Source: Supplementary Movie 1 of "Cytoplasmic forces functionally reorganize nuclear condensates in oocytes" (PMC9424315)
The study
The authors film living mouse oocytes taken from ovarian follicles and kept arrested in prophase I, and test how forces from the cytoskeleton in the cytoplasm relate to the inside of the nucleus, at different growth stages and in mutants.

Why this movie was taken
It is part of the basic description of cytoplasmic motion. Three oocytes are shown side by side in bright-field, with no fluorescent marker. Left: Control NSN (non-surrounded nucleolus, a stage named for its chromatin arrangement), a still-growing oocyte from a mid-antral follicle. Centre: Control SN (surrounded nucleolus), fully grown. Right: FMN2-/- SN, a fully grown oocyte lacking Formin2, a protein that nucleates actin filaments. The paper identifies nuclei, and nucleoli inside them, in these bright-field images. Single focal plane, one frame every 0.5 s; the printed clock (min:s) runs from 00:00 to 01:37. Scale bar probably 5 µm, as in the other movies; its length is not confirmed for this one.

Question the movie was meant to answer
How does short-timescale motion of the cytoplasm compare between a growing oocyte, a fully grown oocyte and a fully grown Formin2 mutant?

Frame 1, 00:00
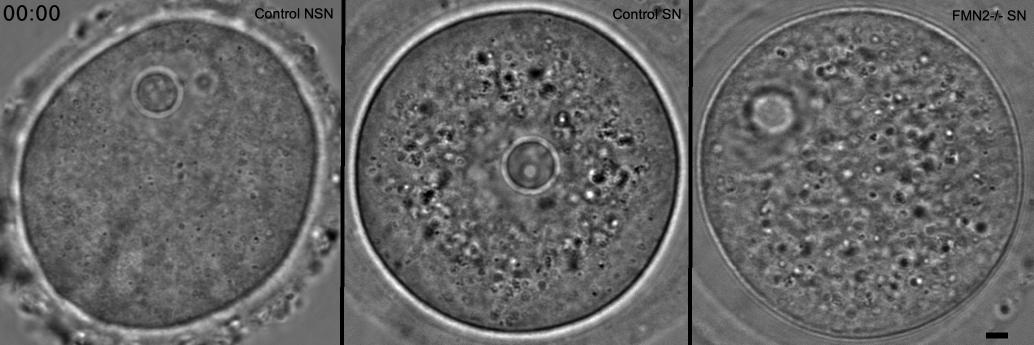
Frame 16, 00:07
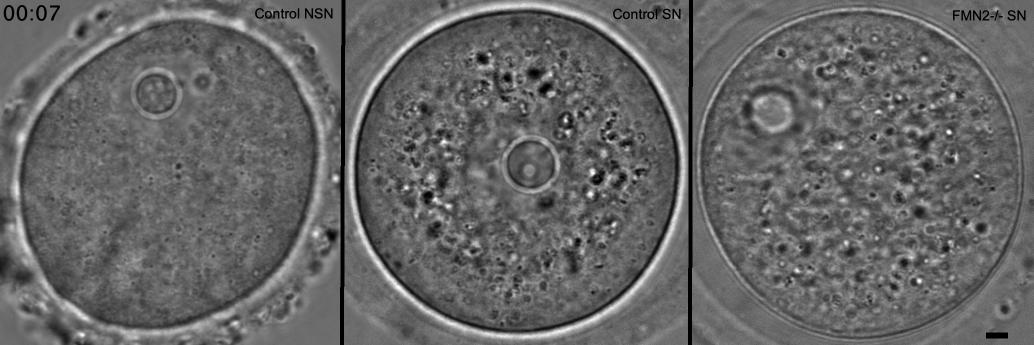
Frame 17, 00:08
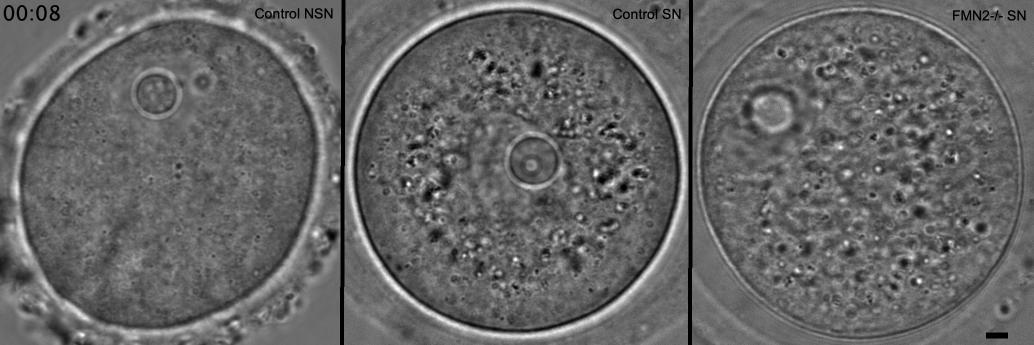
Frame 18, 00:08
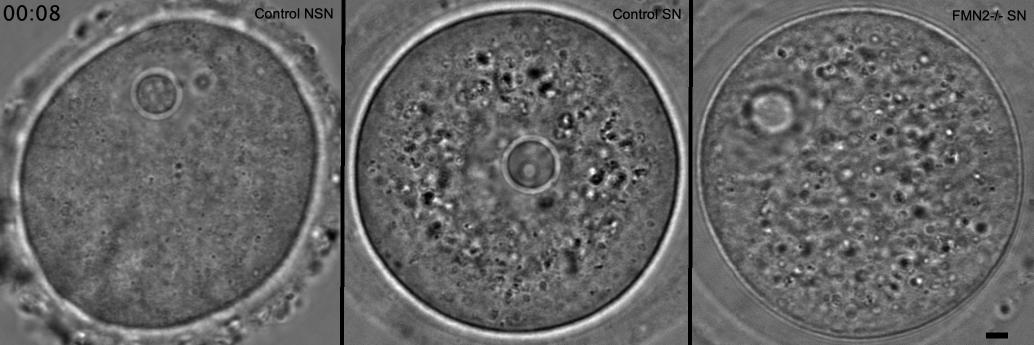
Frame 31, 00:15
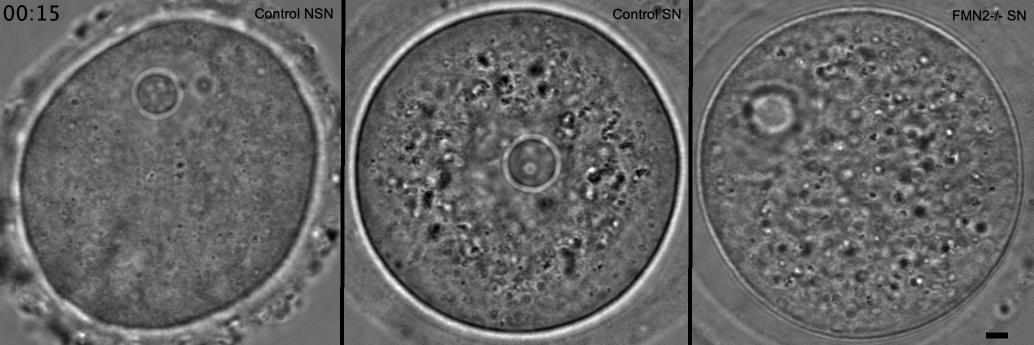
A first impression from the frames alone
The companion nucleolus swings around the main one and returns at a fixed distance. From the measurements in the notes: the companion moves about 1.5 µm around the main nucleolus by 00:46, keeps about 10.5 µm separation, and is nearly back by 01:30. Independent diffusion should change separation as well as angle. A nuclear interior that turns or shears as a unit, or a link between the nucleoli through chromatin, would preserve the distance. Rocking of the nucleus by cytoplasmic pushes is a plausible cause but is inference. A tilt of the pair out of the plane would shorten the apparent distance only slightly and could be missed.

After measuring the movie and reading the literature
Small nucleolus slides sideways; landmarks do not follow
In the one growing mouse oocyte filmed here, the smaller nucleolus slides about 2 µm sideways around the bigger one and most of the way back while their spacing barely changes, but landmarks on the bigger nucleolus do not make the return trip, so simple in-plane rocking of the whole nucleus does not explain it.

The growing (NSN) oocyte has a large nucleolus and a small companion. This is one pair in one cell, with no envelope or chromatin marker, one focal plane and no manipulation, so mechanism is untested.

Tracked through all 196 frames, the companion stays 10.4 µm from the large nucleolus (SD 0.13 µm) while its bearing swings through 11.4°, about 2.1 µm of arc. It is furthest near 46 s, mostly back by 92 s, then leaves again. Surroundings move by no more than 0.2 µm. Sideways motion exceeds radial motion already at 2 s (ratio 3.8; none of 5000 isotropic walks reached it). Given that bias, the long excursion is only borderline (p=0.06-0.07). The observation holds, but the return is a single event.

Does the interior turn as one? On the way out, companion, vacuoles and rim satellite all turn the same way (-9.2, -8.5, -6.8°). On the way back the companion turns +9.3° and the landmarks -4.1 and -2.0°; in the fast 12-18 s step it moves 5.7° and they move 1.0-1.6°. This survives leaving out any sector of the vacuole pattern, and an injected rotation is recovered. Simple in-plane rocking therefore fails. Inner and outer vacuoles disagree on the way out, so deformation or motion in depth is possible; the companion's look also covaries with separation (0.70).

Movie 4 gives two more pairs. Sideways excess appears in 1 of 2 (control, not taxol) and an out-and-back swing in 0 of 2. Among 19 bodies there, least motion at 10 s points within 30° of the main nucleolus in 16 and of the edge normal in 14, so these constraints are not separated. Both nucleolus pairs are exceptions to the first, which speaks against a special link between nucleoli. Collective turning of about 5° appears in 1 of 4 NSN nuclei (control); taxol and Fmn2-/- turn 2° or less. But the sideways bias persists in taxol and Fmn2-/- speckles, so force dependence is not shown. Whole-image rotation cannot be excluded in Movie 4, which has no outside landmark.

I favour a soft, stirred interior with partial turning and shear, as inference (55%).

The source paper already reports cytoplasmic agitation of nuclear bodies and plots droplet diffusion; Fig. 1 and Supplementary Fig. 1 show no pair motion. Nucleolar pair motion has been decomposed in human cells (PMC6879204). What remains new is small: sideways motion at held spacing, out of step with the large nucleolus's own landmarks, in one cell.

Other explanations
1. Rigid rocking of the whole nucleus, about 15% including rotation in depth. For: first-half angles agree; in 1 of 4 Movie 4 NSN nuclei (control) six bodies turn about -5° with the outline (correlation 0.82). Against: return and fast step in Movie 1 (3 of 3 landmark sets fail to return: inner ring, outer ring, satellite); in Movie 4 control the outline ends at -1.9° and residuals reach 0.42 µm. A rotation out of the plane could hide part of the turn.
2. Elastic or chromatin tether between nucleoli, about 12%. For: separation SD 0.13 µm; along-line correlation about 0.8. Against: in Movie 4 the line effect is absent in 2 of 2 nucleolus pairs (31-71° off) and present in 16 of 17 speckles at 2 s and 16 of 17 at 10 s, so no special nucleolus link is needed. The source finds F-actin absent from the nucleus interior (Supplementary Fig. 1 legend), which disfavours an actin link; chromatin is untested.
3. Tilt or focus change as the main cause, about 10%. For: the companion's centre contrast covaries with separation (0.70) and angle (0.43). Against: a 2 µm in-plane arc at nearly constant separation.
4. Drift, splice or tracking error, about 5%. Against: checks.
5. Independent isotropic diffusion, about 3%. Against: anisotropy and shared along-line motion.

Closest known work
Nearest opened: PMC9424315 (the source, opened). Same: mobility of nuclear bodies under cytoplasmic agitation in these oocytes. Different: single speckle droplets; no pair geometry or turning seen in the passages and figures read.
PMC6879204 (opened at passages): human nucleolar pairs with velocity decomposed relative to the joining line; independent motion when not fusing, correlated before coalescence. Same kind of measurement; different cells, 5-min steps, no arc at held distance in the passages read.
PMC7054987 (opened at passages): active diffusion of oil droplets and nucleus in oocyte cytoplasm; nothing on nucleolar pairs there.
PMC8613291 (not opened; abstract): simulated chromatin network retards nucleolar coalescence.
PMC4649616 (not opened; abstract): nuclear actin holds nuclear bodies in Xenopus oocytes.
Ref. 11 of the source, on active diffusion of the chromatin-embedded nucleolus, did not appear in my searches and was not read; it may cover part of this. Nuclear rotation in somatic cells is established knowledge; a check found no relevant paper.
Left as new: the pair's tangential motion at nearly constant spacing, and its mismatch with the main nucleolus's own landmarks, in one cell.

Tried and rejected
Adjacent cytoplasmic flow as driver: four patches correlate only 0.27-0.38 with the companion over 10 s and show no matching 1 µm displacement at 12-18 s; the estimator was not validated, so inconclusive. Direct outline of the envelope in Movie 1: not possible. Line-to-nucleolus versus edge-normal test in Movie 4: does not separate the two. Force-dependence of the sideways bias: not supported; taxol speckles next to the main nucleolus have ratios of 4-15 and Fmn2-/- speckles rise to 2.6-11 at 20 s, so only the amplitude is smaller there. Taxol points turn with a range of 2.0° and correlate 0.91 with the outline, while its companion does not follow. Nocodazole NSN: bodies not coherent (residual up to 1.18 µm), outline correlation 0.49, one body's ratio 0.7-1.3. First tracker run gave no output (replaced by); patch drift failed in a check, redone in a check.

